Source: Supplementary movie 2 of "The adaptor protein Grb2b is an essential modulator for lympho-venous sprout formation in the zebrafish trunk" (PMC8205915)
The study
The authors examine mutants in grb2b, which encodes an adaptor protein that can bind the receptor VEGFR3 in vitro, and ask what it does in the development of veins and lymphatic vessels in the zebrafish trunk.

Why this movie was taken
It is one of a set of overnight time-lapse movies comparing wild-type and mutant embryos; this one shows a grb2b mu404 mutant (2 bp deletion, predicted early stop). Single panel, confocal view of the trunk of a living embryo. flt4:mCitrine (green) highlights venous and lymphatic endothelial cells; flt1:tdTomato (red) highlights arterial endothelial cells. The posterior cardinal vein is the strongly green horizontal vessel low in the frame; the upright vessels above are intersegmental vessels. The paper gives about 30 to 48 h post-fertilization for the set; 36 frames, no printed clock, frame interval not stated. No scale bar is visible in the frames supplied.

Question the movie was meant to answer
What do endothelial cells of the posterior cardinal vein do during this period in a grb2b mutant, and how do they behave relative to the intersegmental vessels?

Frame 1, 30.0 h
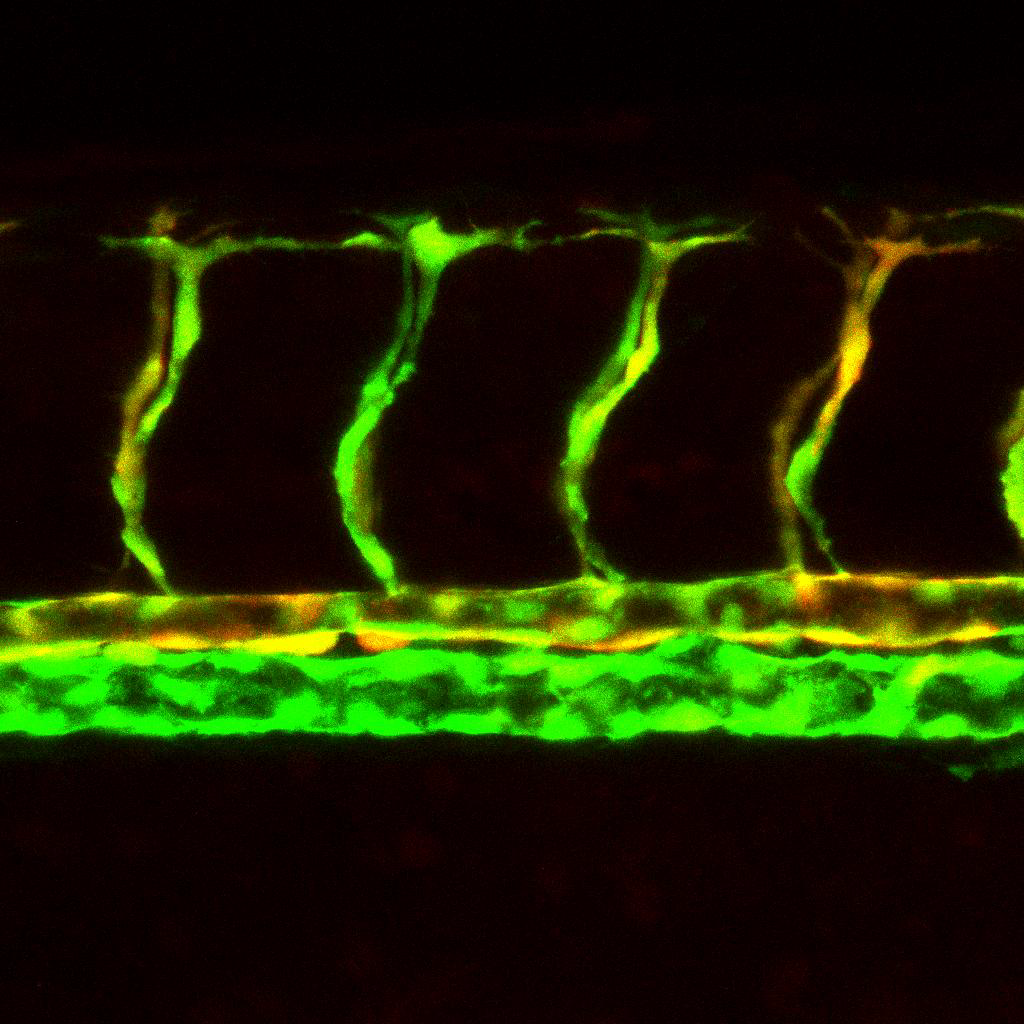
The trunk circulation at this stage is a primary arterial network waiting for its veins and lymphatics. The dorsal aorta, marked by flt1:tdTomato mixed with mCitrine, lies just above the posterior cardinal vein, whose endothelium is strongly flt4:mCitrine-positive. The intersegmental vessels run from the aorta up between the somites and branch at the top, where their tip cells extend filopodia and some already join neighbours to begin the dorsal longitudinal anastomotic vessel. The paired strands in several segments are probably left and right vessels projected together.

In wild-type embryos, Vegfc acting through Flt4 (VEGFR3) next drives a second wave of sprouting from the vein. Roughly half of these sprouts connect to intersegmental vessels and turn them into veins; the others move to the horizontal myoseptum as parachordal lymphangioblasts, precursors of the trunk lymphatics. Because Grb2b can bind VEGFR3 in vitro, the mutant tests whether it helps venous cells to leave, migrate or connect.

For now primary sprouting looks well advanced without functional Grb2b, though maternal product or the related Grb2a could compensate. The vein's dorsal wall is fairly even, with no clear secondary sprout rising past the aorta. The intersegmental cells still carry much mCitrine, so that marker alone cannot identify a vessel as venous; a visible connection to the vein is needed.

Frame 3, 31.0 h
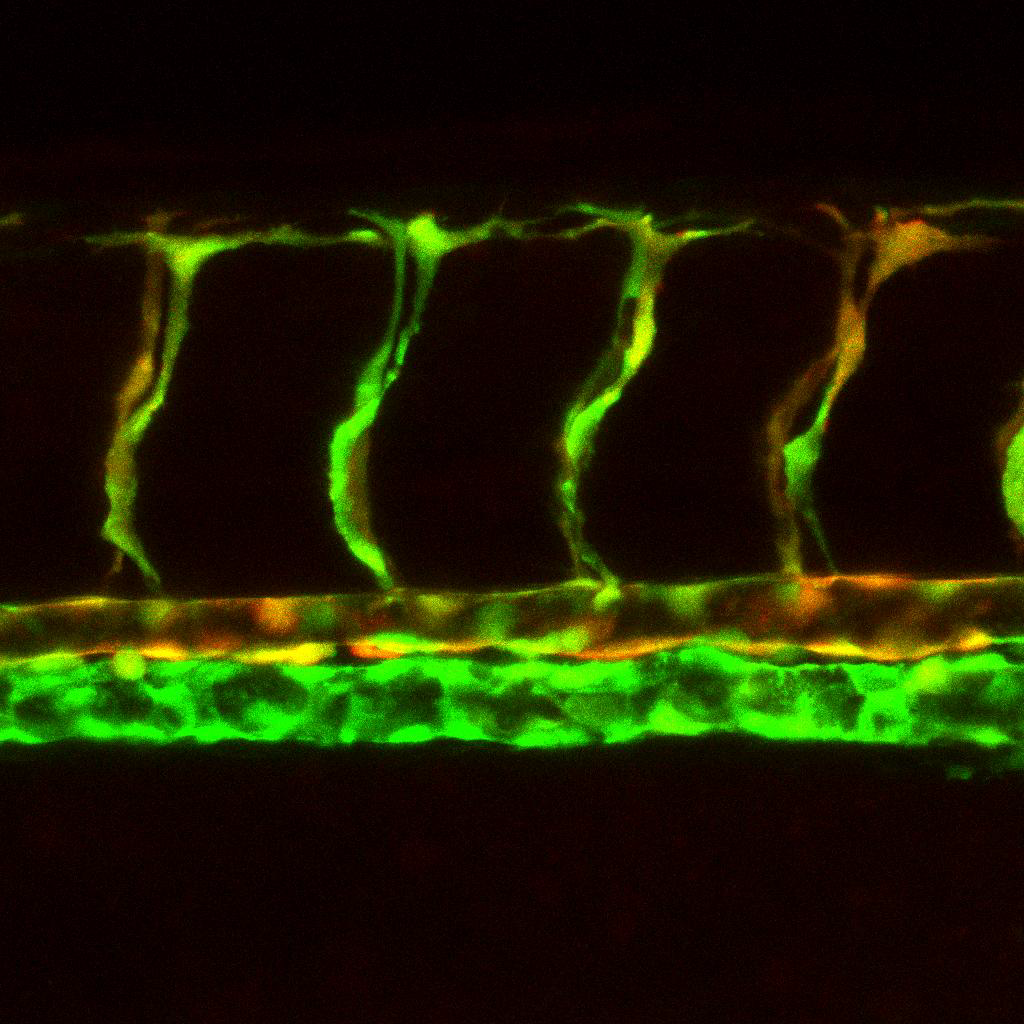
The primary intersegmental vessels are still building their roof, while the vein has yet to send a sprout past the aorta. In the first segment, a strongly mCitrine-positive cell body swelling part-way up one strand has moved to the dorsal junction within the first half hour, leaving a thinner stalk. In the fourth, an flt1-rich cell body broadens at the junction only by 31 h. Both fit endothelial cells moving dorsally to supply the anastomosis, although division could also contribute in the fourth.

Between aorta and vein, below the first segment, a flattened cell carrying both markers progressively rounds up. Its place at the aortic floor suggests a haematopoietic cell beginning to emerge, as occurs there at this age in wild type, but mitotic rounding is equally possible. It is not evidence of venous sprouting.

The vein's dorsal wall stays continuous. Wild-type secondary sprouting is only just due, so this says little yet about Grb2b.

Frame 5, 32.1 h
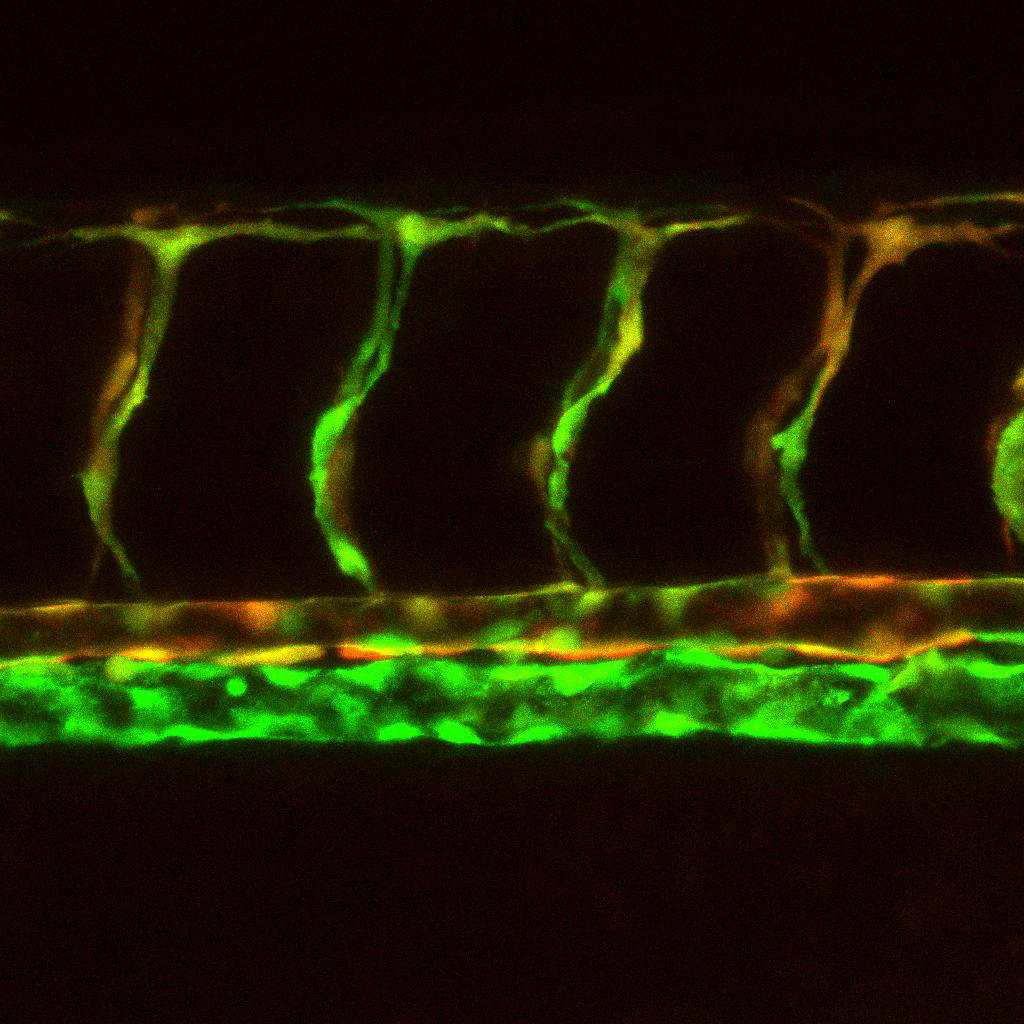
The venous endothelium is still remodelling in place: no cell climbs past the aorta, and no intersegmental vessel has gained a visible link to the vein. The vein is already a hollow tube, with bright dorsal and ventral walls around a darker lumen. The cells lining it shift position without changing that arrangement, and because their mCitrine is falling from saturation, a smoother look would not show that they flatten. One small round mCitrine-positive body appears within its outline only at 32.1 h. It may be a fragment of a dying cell or a detached cell; one frame cannot decide.

The double-marked cell under the aorta below the first segment is smaller but still round, with no daughter pair. That weakens the mitosis reading without proving haematopoietic emergence. Between the fourth and fifth segments, a similar round cell in the vein's dorsal wall has become an oblique wedge by 32.1 h, its point meeting the aortic floor. It could be migrating or could be an early venous protrusion, so it deserves following.

In the third segment, an flt1-positive cell body bulges progressively from its strand, probably by migration or rounding before division. At about 32 h, absent venous sprouts could still reflect normal timing.

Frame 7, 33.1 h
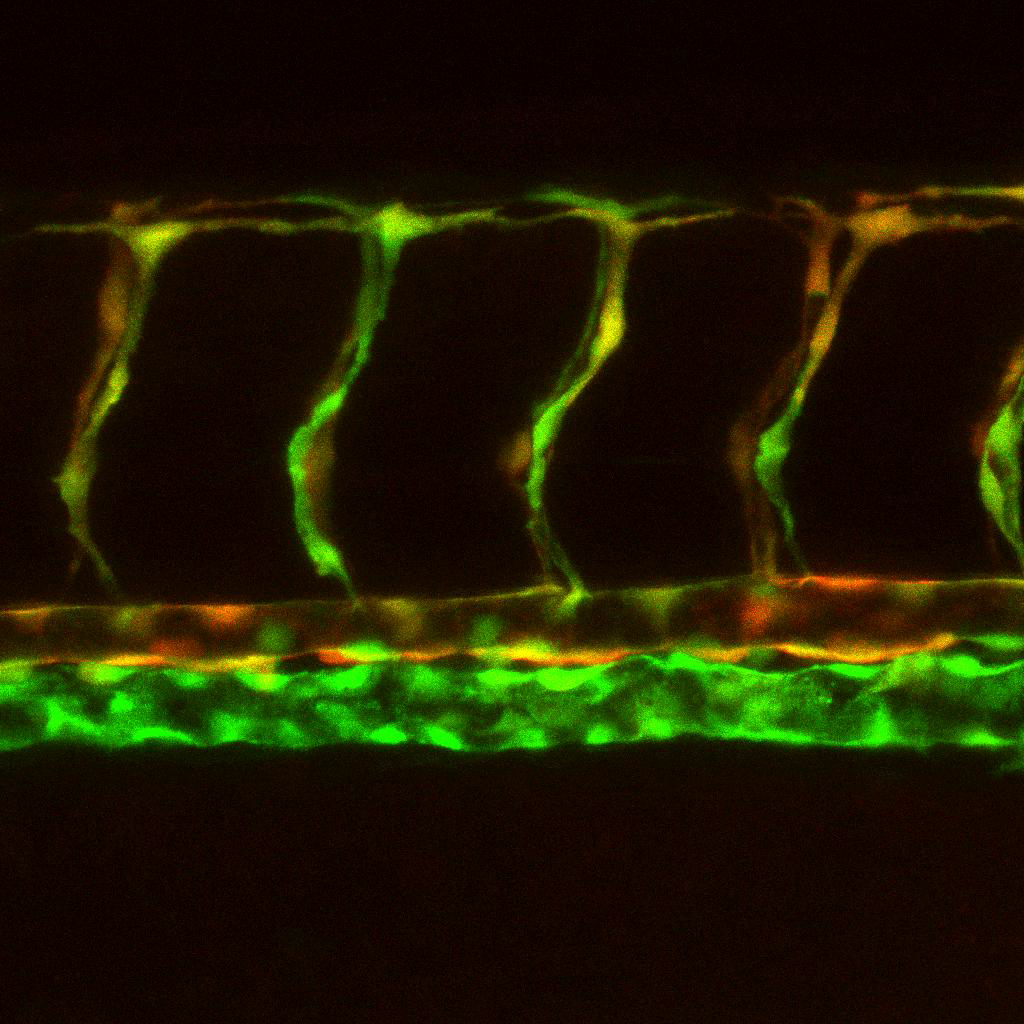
The intersegmental endothelium is still rearranging while the vein withdraws a first tentative protrusion and sends out no sprout. The wedge of venous cell between the fourth and fifth segments still points at the aortic floor at 32.6 h, then blunts into a broad dome by 33.1 h, so if it was probing dorsally it did not persist.

In the first segment an flt1-rich cell body glides dorsally along its strand over the hour, fitting migration toward the anastomosis. In the second, a strongly mCitrine-positive cell compacts by 32.6 h, then is replaced at 33.1 h by a thinner stretch with two swellings; a further swelling at the vessel base was already there. This is probably either renewed elongation or division along the vessel axis; no mitotic figure can be seen to decide.

The flt1-positive bulge in the third segment persists undivided, making pre-mitotic rounding less likely. The double-marked cell below the first segment flattens out again by 33.1 h, which suits a reversible shape change better than steady haematopoietic emergence. The small round body in the vein is gone by 32.6 h, so it was not a settled cell and may have been swept away or cleared. Round mCitrine-positive cells overlap the aorta but show no clear connection to the vein, so they are probably aortic. At 33 h, absent sprouting could still be normal timing.

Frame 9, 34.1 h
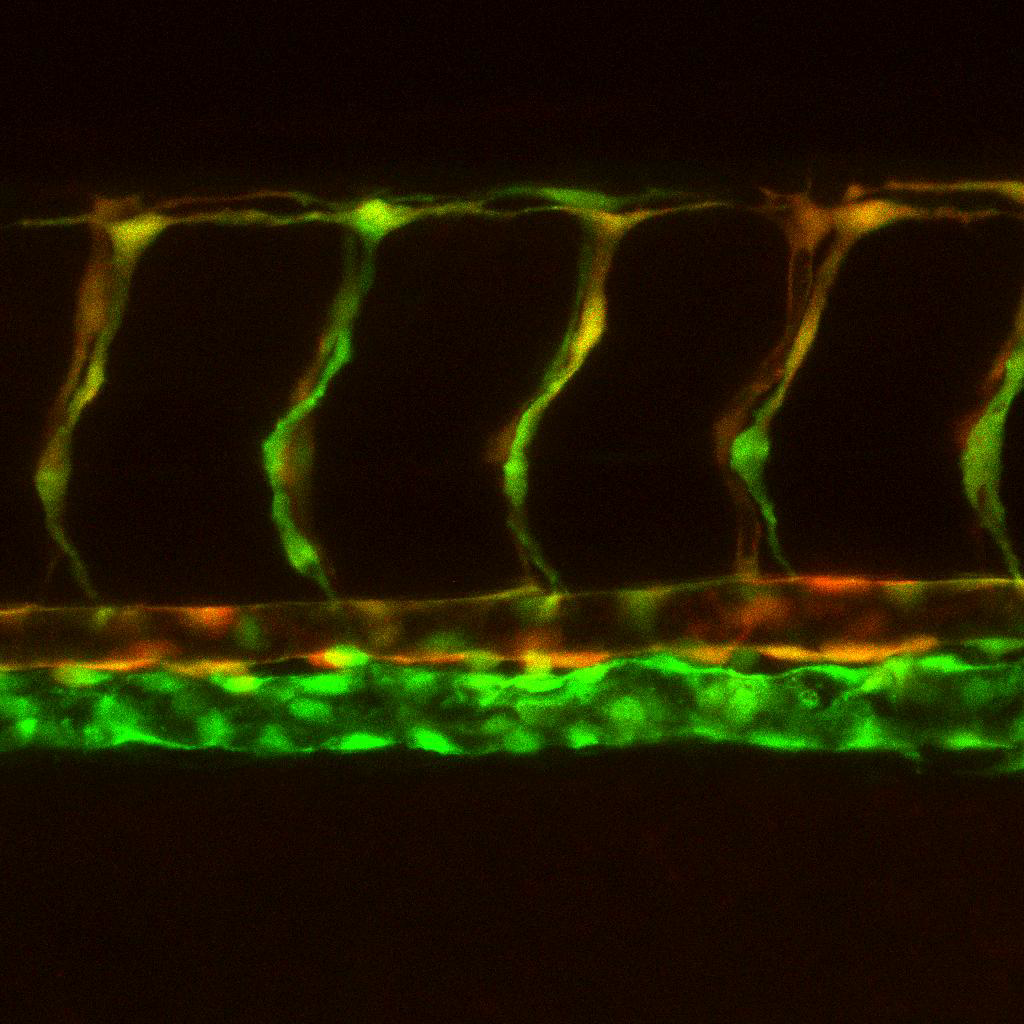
The intersegmental vessels now try to open lumens while still feeding cells into their dorsal roof, and the vein remodels its upper wall without releasing a sprout. At 33.6 h the third vessel's lower stalk becomes two thin walls around a gap, and the fifth vessel's broad mCitrine-positive cell parts around a space. Both have filled in again by 34.1 h. Opening in more than one vessel within the same half hour suggests a shared push, probably blood pressure from the aorta, acting on tubes that cannot yet stay open.

In the fourth segment, an flt1-rich cell body just below the junction reaches the anastomosis by 33.6 h and extends fine filopodia there. It leaves two thin parallel walls, probably another lumen, which remains at 34.1 h. In the second segment a cleft separates the two upper mCitrine-rich bodies at 33.6 h, so two adjoining cells now seem likelier than one elongating cell, though their origin remains unknown.

Below the third vessel, vein cells thicken the dorsal wall, then lie as overlapping strands. A double-marked body rounds up between the aortic floor and vein; its flt1 signal favours an aortic, possibly haematopoietic, cell, but overlap could mimic this. No cell passes the aorta, so at 34 h delay remains possible but unproven.

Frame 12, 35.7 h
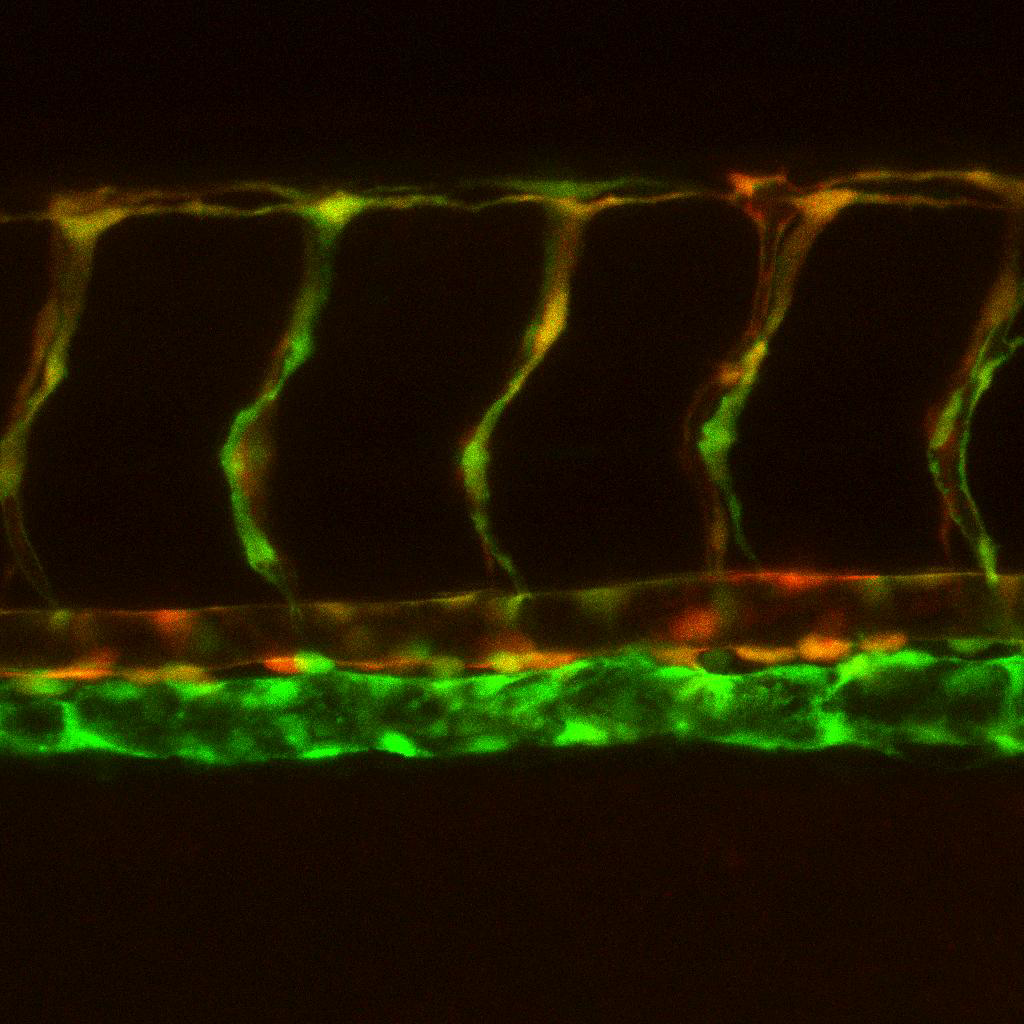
The vein holds its form as an open tube and still sends no cell past the aorta. Its lumen, darker than the mCitrine-rich dorsal and ventral walls, is no wider than before, and cross-strands, probably edges of neighbouring cells, still overlie it. Between the fourth and fifth segments, venous cells remain gathered at the dorsal wall, a possible sprout site, but no clear protrusion climbs from it.

The change lies in the arterial vessels. The fifth intersegmental vessel's broad mCitrine-positive cell parts again into two thin walls by 34.6 h, and this time the gap persists to 35.7 h, so its lumen is probably stabilising. In the third, the flt1-positive bulge flattens back against the vessel without visibly dividing, favouring shape change.

Below the fourth segment, the smooth aortic floor breaks into rounded, double-marked cells, strengthening the case for haematopoietic emergence. A dim, round cell with mCitrine but little flt1 signal sits in the dark space just beneath this floor; it may be a blood precursor that has already left the aorta, or a passing cell. An flt1-positive body in the nearby vein appears at 34.6 h and is gone by 35.7 h; its origin is unknown.

Wild-type sprouts are often appearing by now, so delay is becoming plausible.

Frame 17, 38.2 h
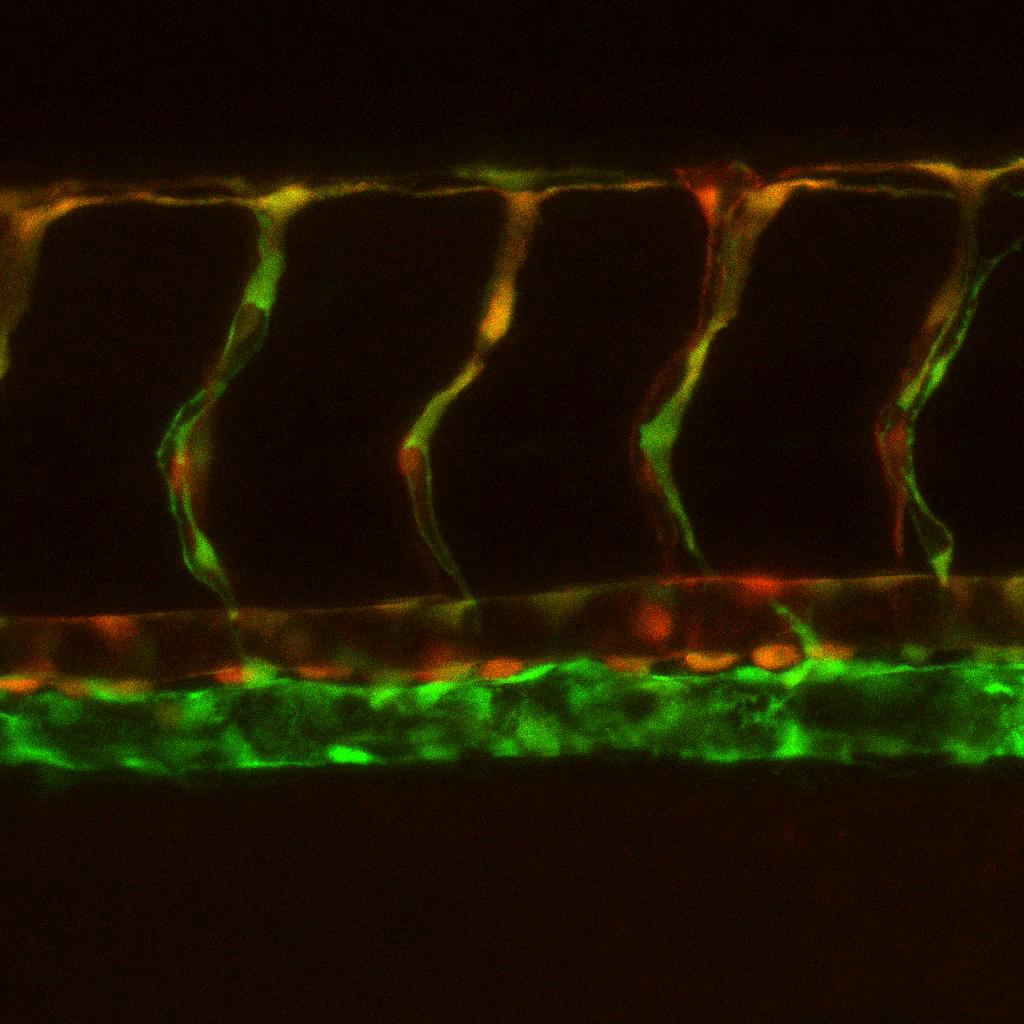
A venous endothelial cell has now begun secondary sprouting, so leaving the vein does not absolutely require zygotic Grb2b. The sprout arises between the fourth and fifth segments, from the dorsal-wall cluster suspected earlier. A faint protrusion pokes past the aortic floor at 36.2 h and reaches out as a hair-thin filopodium toward the fourth intersegmental vessel at 36.7 h. By 37.7 h a stouter, upright process comes close to the aortic roof, but by 38.2 h the sprout has shortened to little more than half the aorta's height and leans toward the fourth vessel, leaving a faint spur behind. The cell is therefore testing directions by extending and withdrawing processes. It remains rooted in the vein and touches no intersegmental vessel, so its fate is open. Vegfc-Flt4 signalling probably drives it. This single late sprout suits delay or reduced frequency, though the clock is approximate.

Meanwhile the intersegmental vessels are opening lumens. In the second, solid-looking cells become thin paired walls by 37.2 h, and the gap extends dorsally by 37.7 h. In the third, the lower stalk opens, narrows and reopens repeatedly, as an unstable lumen under fluctuating pressure probably would. A faint strand continues from the second vessel's base across the aorta, but overlap could mimic a venous connection.

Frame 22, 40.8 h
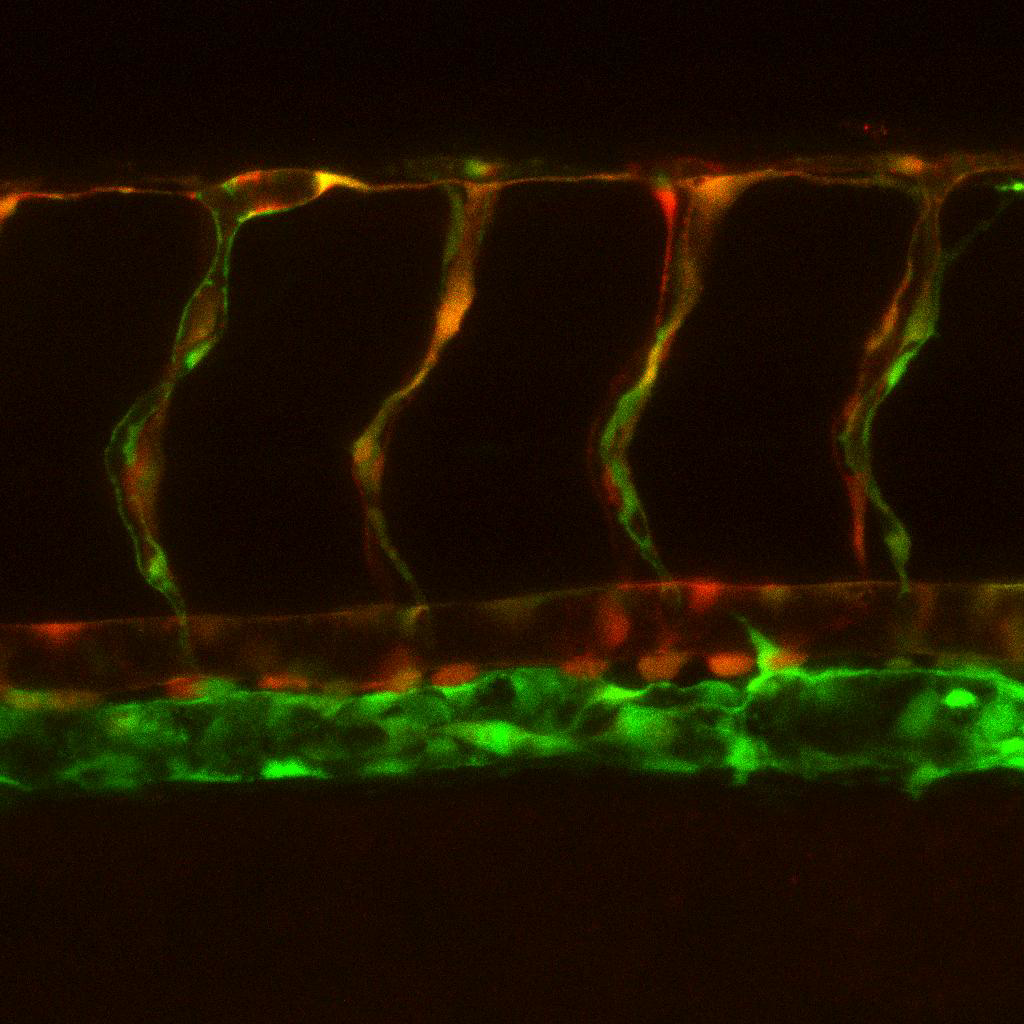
The venous sprout has stalled rather than climbed. Its base fills out into a broad triangle, probably as the cell body moves in, although it overlaps a double-marked cell of the aortic floor. Over about 2.5 h its tip wavers between half and two-thirds of the aorta's height, reaching up at 40.3 h and thinning back by 40.8 h, without contacting the fourth intersegmental vessel. No second sprout appears. In wild type, several sprouts would usually be beyond the aorta by now, so Grb2b may support migration as well as initiation; one sprout cannot prove this.

The arterial network advances meanwhile. The second vessel's lumen reaches its dorsal junction at 39.8 h and by 40.3 h has inflated a cavity within the anastomosis, still open at 40.8 h and bounded by an mCitrine-rich cell. Blood pressure probably drives this. The fourth vessel opens at 38.7 h, from its middle up into the junction, then narrows by 39.3 h and has largely shut by 39.8 h. Neither change requires a venous connection.

Under the fourth vessel, a flat cell of the aortic floor bends into a cup above a dark subaortic space at 38.7 h and then rounds up. This strongly suggests haematopoietic emergence, though it has not clearly detached.

